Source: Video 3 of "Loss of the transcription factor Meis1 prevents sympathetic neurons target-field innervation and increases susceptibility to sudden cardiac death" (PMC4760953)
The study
The authors inactivate the transcription factor gene Meis1 in the mouse peripheral nervous system (PLAT-CRE::Meis1 LoxP/LoxP) and examine the development of sympathetic neurons, their innervation of target organs, endosomes in their axons, and heart rhythm.

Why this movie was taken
It is one of four movies of endosome traffic in wild-type and mutant axons. Superior cervical ganglion explants from E16 mouse embryos were grown with Ngf, electroporated after 24 h with a Rab5-GFP plasmid, and filmed 24 h later on a confocal microscope at 37 °C. Green is Rab5-GFP, which marks early endosomes. The caption says wild-type neurons; the Figure 7 legend instead cites Video 3 as the mutant, so the genotype is not fully certain. Single panel, one colour. The caption gives a 2 min acquisition; 40 frames would be about 3 s apart if they cover all of it. No clock or scale bar is visible in the frames shown, and the direction of the cell body is not stated.

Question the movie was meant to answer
How do Rab5-GFP endosomes behave along the axon over 2 min: do they move or not, in which direction, and how fast?

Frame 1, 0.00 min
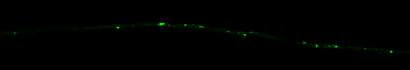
A sympathetic neuron from an embryonic superior cervical ganglion has grown this axon in culture, and Rab5-GFP marks the early endosomes inside it. Rab5 is a small GTPase that, in its GTP-bound form, sits on newly internalised membrane and recruits factors for tethering and fusion. In sympathetic neurons generally, Ngf binds TrkA at the axon and the endocytosed receptor first enters Rab5-positive endosomes; in mouse sympathetic neurons, however, most TrkA that reaches the soma travels in multivesicular bodies carrying Rab7 (PMC5811214). Rab5 traffic therefore reports mainly early sorting and perhaps part of the survival signal's journey. Dynein pulls endosomes along microtubules toward the soma; kinesins drive movement the other way. The experiment asks whether this traffic runs normally, since loss of Meis1 might disturb it; whether this axon is wild type or mutant is uncertain.

At the start, the axon holds roughly a dozen distinct Rab5-positive puncta, unevenly spaced, some gathered in short groups and others alone along nearly empty stretches. The faint label filling the shaft is probably cytosolic Rab5-GFP plus vesicles too small to resolve. The brightest, slightly elongated punctum could be a large endosome, several crowded together, or one that moved during the scan. One frame cannot separate moving endosomes from parked ones, and without the soma's position, any movement cannot be called retrograde or anterograde.

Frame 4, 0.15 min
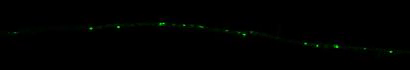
One early endosome is now travelling along the axon while most others stay put. A Rab5-positive punctum appears on a previously empty stretch at about 0.05 min, then advances in the same direction in both following frames, covering roughly a quarter of the gap to its nearest parked neighbour in about 6 s. Successive steps one way suggest a motor pulling it along microtubules rather than diffusion, though two steps are few. It brightens as it goes, so it probably came into focus or arrived from further back; rapid Rab5 recruitment is less likely but not excluded. Without the soma's position, dynein and kinesin remain equally possible.

Most other endosomes hold position, perhaps tethered or in a pause between runs. The brightest one resolves into two touching puncta, favouring the earlier idea of crowded endosomes, although a fission event would look similar.

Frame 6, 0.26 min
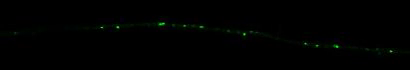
The travelling endosome makes one more run and then stops, so its transport comes in bursts. In the first 3 s or so the Rab5-positive punctum covers more than a third of the remaining distance to its parked neighbour, its fastest step yet and in the same direction. Over the next interval it hardly moves. A third step the same way strengthens the case for motor-driven transport. The halt, well short of the neighbour, is not a docking or fusion event; the motors may have detached, met an obstacle or been opposed by motors of the other polarity, and one stationary interval cannot tell a pause from a lasting stop.

Most other endosomes stay parked. The bright touching pair has not separated, which gives no support to fission. Some weaker puncta fade, including one near the far end where fainter spots appear beyond it; this could be movement, loss of focus or loss of Rab5.

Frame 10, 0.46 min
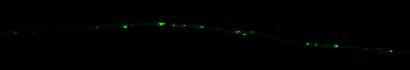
The stop was only a pause: the travelling endosome crept for about 3 s, then ran again and reached its parked neighbour by about 0.41 min, when the two formed one elongated Rab5-positive spot. One compact punctum then lies farther along in the same direction, and the parking site is empty. The pair may have fused, since Rab5 recruits tethering and fusion factors, or the two may be travelling together unfused, too close to resolve. The final spot is somewhat brighter than either endosome was alone, which favours both being in it, but it falls short of their sum, so one lost to focus is not excluded. As the runner leaves its pausing place, a weak punctum brightens behind it at 0.36 min and stays there. It could be a fragment the runner shed, or a separate faint endosome coming into focus, since a trace of signal was already there.

A second, weaker endosome has also left its place in the middle of the axon, covering over half the distance to its bright neighbour in the same direction, fastest at the end, and overlapping a faint punctum parked just behind that neighbour. Another, farther along, jumps forward and then slips part of the way back, perhaps from opposing motors or a loose tether. Most others, including the bright touching pair, stay parked. Without the soma's position, the shared direction still cannot be called retrograde.

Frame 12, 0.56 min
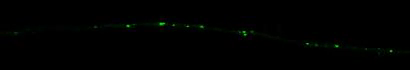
An early endosome in the middle of the axon, probably the second mover noted earlier, has run up alongside its parked neighbour without merging with it. It closes about half the gap in the first 3 s and most of the rest in the next, a steady advance that fits motor-driven transport. The two Rab5-positive puncta now lie side by side across the axon's width, still resolved, so they may be on separate microtubules or starting to tether; this could precede fusion or be a passing event. The weak punctum now visible behind the mover lies where a faint endosome has been parked since the start. The mover overlapped it on the way in and has probably passed it, so moving and parked endosomes can cross within this thin axon without lasting fusion; a fragment shed by the mover would look similar.

Elsewhere, the bright endosome before the touching pair shifts slightly the same way, mostly in the second step. A weaker one beyond the pair slips back, then moves forward farther, suggesting opposing motors or a loose tether. Most others, including the touching pair, remain parked.

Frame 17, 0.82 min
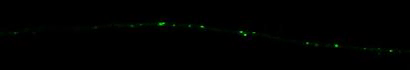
Movement in the axon becomes smaller and partly reversible, with no long run. A weak Rab5-positive endosome just ahead of the bright one travels nearly halfway to the touching pair by about 0.72 min, then slips back about half that distance, mostly in the last 3 s. That reversal would fit opposing motors on one endosome, though a faint spot could be confused with another vesicle.

The bright endosome creeps the same forward way and dims abruptly between about 0.72 and 0.77 min. Since the touching pair stays bright, general bleaching is unlikely. Loss of focus is possible, as is release of Rab5, which in other cells accompanies early-to-late endosome conversion.

The side-by-side endosomes mid-axon did not fuse: by the end the upper one's place is empty, and one brighter punctum lies slightly behind it. It may have backed up to join the weak follower, or the follower brightened as it vanished. Most other endosomes stay parked.

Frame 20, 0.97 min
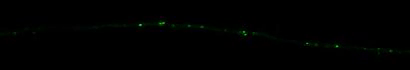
Two opposite events change how the axon's endosomes are grouped. The bright endosome between the touching pair and the mid-axon pair gives way to two weaker Rab5-positive puncta: one stays, while the other advances more than halfway to the mid-axon pair, fastest around 0.87–0.92 min and then slowing. The mover could be a carrier that budded off, or a separate endosome previously overlapping the parked one.

Behind the touching pair, the dimmed endosome creeps forward, then apparently jumps to its weak neighbour by 0.97 min, where one bright punctum replaces both. They may have fused or merely overlapped. The rapid recovery in brightness makes lasting Rab5 release, raised earlier, less likely than a change in focus.

The upper mid-axon endosome moves forward beside its partner again, then slips back slightly, so they remain two, perhaps loosely tethered. The touching pair also stays resolved and parked. The longer moves again share one direction, which still cannot be called retrograde.

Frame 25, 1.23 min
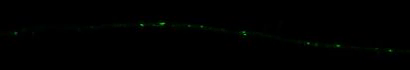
A weak Rab5-positive punctum leaves the bright endosome behind the touching pair, so the merging at 0.97 min was either a brief contact or overlap, or was followed by a small carrier budding off. By 1.03 min it lies just ahead of the bright one; it then creeps toward the touching pair, stalls after covering about two thirds of the gap, and looks drawn out by 1.23 min. The bright endosome stays put and keeps its regained brightness, so the departing punctum carries only a small share of the signal, and lasting fusion of the earlier two is not excluded.

A small endosome just beyond the mid-axon pair barely moves at first, then runs forward between 1.08 and 1.13 min, covering about a quarter of the way to its next parked neighbour. This abrupt start suggests motors engaging. It then disappears, either by losing focus or signal, or by reaching that neighbour, which looks elongated at 1.18 min, though that would need a step about three times longer.

The endosome at the end of the axon behind all the others shifts briefly forward and back while its signal about doubles, through focus or the arrival of another endosome. Farther along, a faint punctum seems to move the opposite way before fading, so traffic may not be purely one-directional. The previous mover has stalled short of the mid-axon pair, and most others stay parked. The touching pair is no longer clearly resolved, but its two parts were distinct at 1.13 min, so fusion is unproven.

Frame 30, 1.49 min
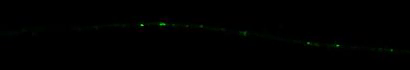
The weak endosome that had slowed behind the touching pair resumes its run and reaches it, making the longest clear move of this interval. It is compact again by 1.28 min, takes its largest step in the next 3 s, and sits against the pair's rear member at 1.33 min. By 1.38 min it is no longer separate and that member is brighter, which fits fusion promoted by Rab5 effectors, or tight clustering below the resolution limit. The pair's two parts are distinct again at 1.38 min, so they had not fused with each other.

The endosome at the end of the axon behind all the others is bright at 1.28 min but gone by 1.33 min and does not return. It may have left the field, moved out of focus or lost Rab5; no run is seen.

The mid-axon pair fades and blurs unevenly, more likely focus than fusion. The earlier mover behind it stays stalled, and most other endosomes remain parked.

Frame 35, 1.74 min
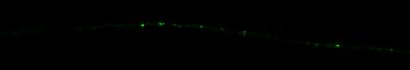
The axon now carries an endosome against the direction of the earlier runs, so traffic here goes both ways. A weak Rab5-positive punctum ahead of the touching pair moves back toward it in two steps between 1.49 and 1.59 min, the first the larger. It covers more than half the distance to a faint parked neighbour, then stays just short of it, still resolved, to the end. It is probably the same endosome that slipped back and then moved forward around 0.56 min, and it has been parked since. One endosome can thus reverse, which would fit motors of both polarities on the same membrane, with regulation or load deciding which pulls. Two successive steps suggest a motor rather than diffusion, though they are few. The axon probably uses both dynein and kinesin, though which served which direction remains unknown.

Beyond the mid-axon pair, a parked endosome dims in place from about 1.64 min and is barely detectable by 1.74 min. Its neighbours keep their signal, so general bleaching is unlikely; local loss of focus or Rab5 release could explain it.

The touching pair still has two parts, whatever became of the weak arrival. The mid-axon pair brightens briefly and fades again, probably through focus. Most others stay parked.

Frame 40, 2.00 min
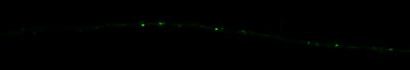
A long-parked early endosome between the touching pair and the mid-axon pair now sets off, showing that a stationary endosome can still be picked up by motors. It covers about three quarters of the distance to the earlier mover stalled ahead of it: two short steps, its largest between 1.85 and 1.90 min, then slow creep. The two Rab5-positive puncta remain separate. The runner brightens late, probably through focus, though Rab5 recruitment is possible.

Closer to the touching pair, one of two weak neighbours apparently jumps forward by 1.85 min, leaving one behind. Either the rear one passed the other, or both shifted. The leader is then lost.

The endosome that dimmed beyond the mid-axon pair is visible again by 1.85 min in the same place, making lasting Rab5 release unlikely. Most others stay parked. Over the 2 min, the clear runs are brief, interrupted and mostly in one direction, but without the soma's position they cannot be called retrograde, nor do they settle the genotype.

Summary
Early endosomes in this cultured sympathetic axon alternate between long parking and brief runs, probably as microtubule motors engage and release. In mouse sympathetic neurons, newly internalised TrkA enters Rab5-positive endosomes, but most TrkA reaching the soma travels in multivesicular bodies (PMC5811214), so these runs report early sorting at least as much as survival signalling. Most Rab5-positive endosomes stayed parked, notably the bright touching pair. One endosome ran from about 0.05 min, paused near 0.26 min, then reached a parked neighbour by 0.41 min. The spot they left as one crept on, dimmed at 0.77 min, reached a weak neighbour by 0.97 min and has been parked there, bright again, since about 1.03 min. Another endosome passed a faint parked one and stopped alongside the mid-axon endosome by 0.56 min, without clear fusion. Most clear runs shared one direction, but a weak endosome that had moved forward around 0.56 min ran the other way between 1.49 and 1.59 min. A long-parked endosome set off late, moving fastest between 1.85 and 1.90 min. Total signal falls by more than a third over the movie, from bleaching or focus, so late disappearances are weak evidence of Rab5 loss.

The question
The movie answers partly. Endosomes do move: comparing 0.00 with 0.46 min shows the first runner and the mid-axon mover displaced, and 1.49 with 2.00 min shows a parked endosome departing. Most stay put, as the touching pair does throughout. Clear runs mostly share one direction, with an opposite run at 1.49–1.59 min, but without the soma's position neither can be called retrograde or anterograde. Speed is relative only: runs come in bursts of a few seconds, separated by pauses or creeping. Without a scale bar or confirmed frame interval, I cannot give micrometres per second. Sampling about every 3 s also misses fast runs: in hippocampal axons the fast Rab5 component averages nearly 2 µm/s (PMC6385319), so a fast endosome could cross several micrometres between frames and be lost.

On genotype, the companion movies help a little. The wild-type axon of Video 1 rearranges its endosomes far more over 2 min than the mutant axons of Videos 2 and 4, where patterns largely persist. This axon lies between them, rearranging more than either mutant and showing multi-step runs, which fits the wild-type caption better than the figure legend. With so few axons at different brightness and magnification, it is not proof, and one axon cannot show a Meis1 effect.

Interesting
1. Several runs slow or end beside parked endosomes (0.56, 1.33 and 2.00 min), but others pause or stall in open stretches (0.26 and 0.97 min). Local sites might hold endosomes through tethers, crowding or microtubule ends; synaptic vesicle precursors in axons do pause at microtubule ends (PMC7873188). Confidence is low, because a crowded axon gives such stops by chance. Kymographs with labelled microtubules, compared with randomised stop positions, would test this.

2. Contact often does not lead to clear fusion. The mid-axon pair stayed resolved or separated again, its second member passed a faint parked endosome on arrival, and a weak punctum left the merged spot of 0.97 min by 1.03 min. Endosomes may touch briefly, or simply overlap on separate tracks. Confidence is moderate that endosomes pass one another, low that membranes touched; the merged spots of 0.41 and 0.97 min could still include a fusion. Two-colour cargo mixing with super-resolution imaging would distinguish these.

3. The bright endosome behind the touching pair, probably the first runner together with its neighbour, creeps for about half a minute, jumps, then parks for the last minute, whereas the runner alone had made abrupt runs. Two cargoes together, fused or tethered, may meet more drag or opposing motors. Confidence is low, because brightness is a poor measure of size and identities are uncertain around 0.41 and 0.97 min. Faster imaging with a membrane-cargo label, and partial dynein or kinesin inhibition, would test it.

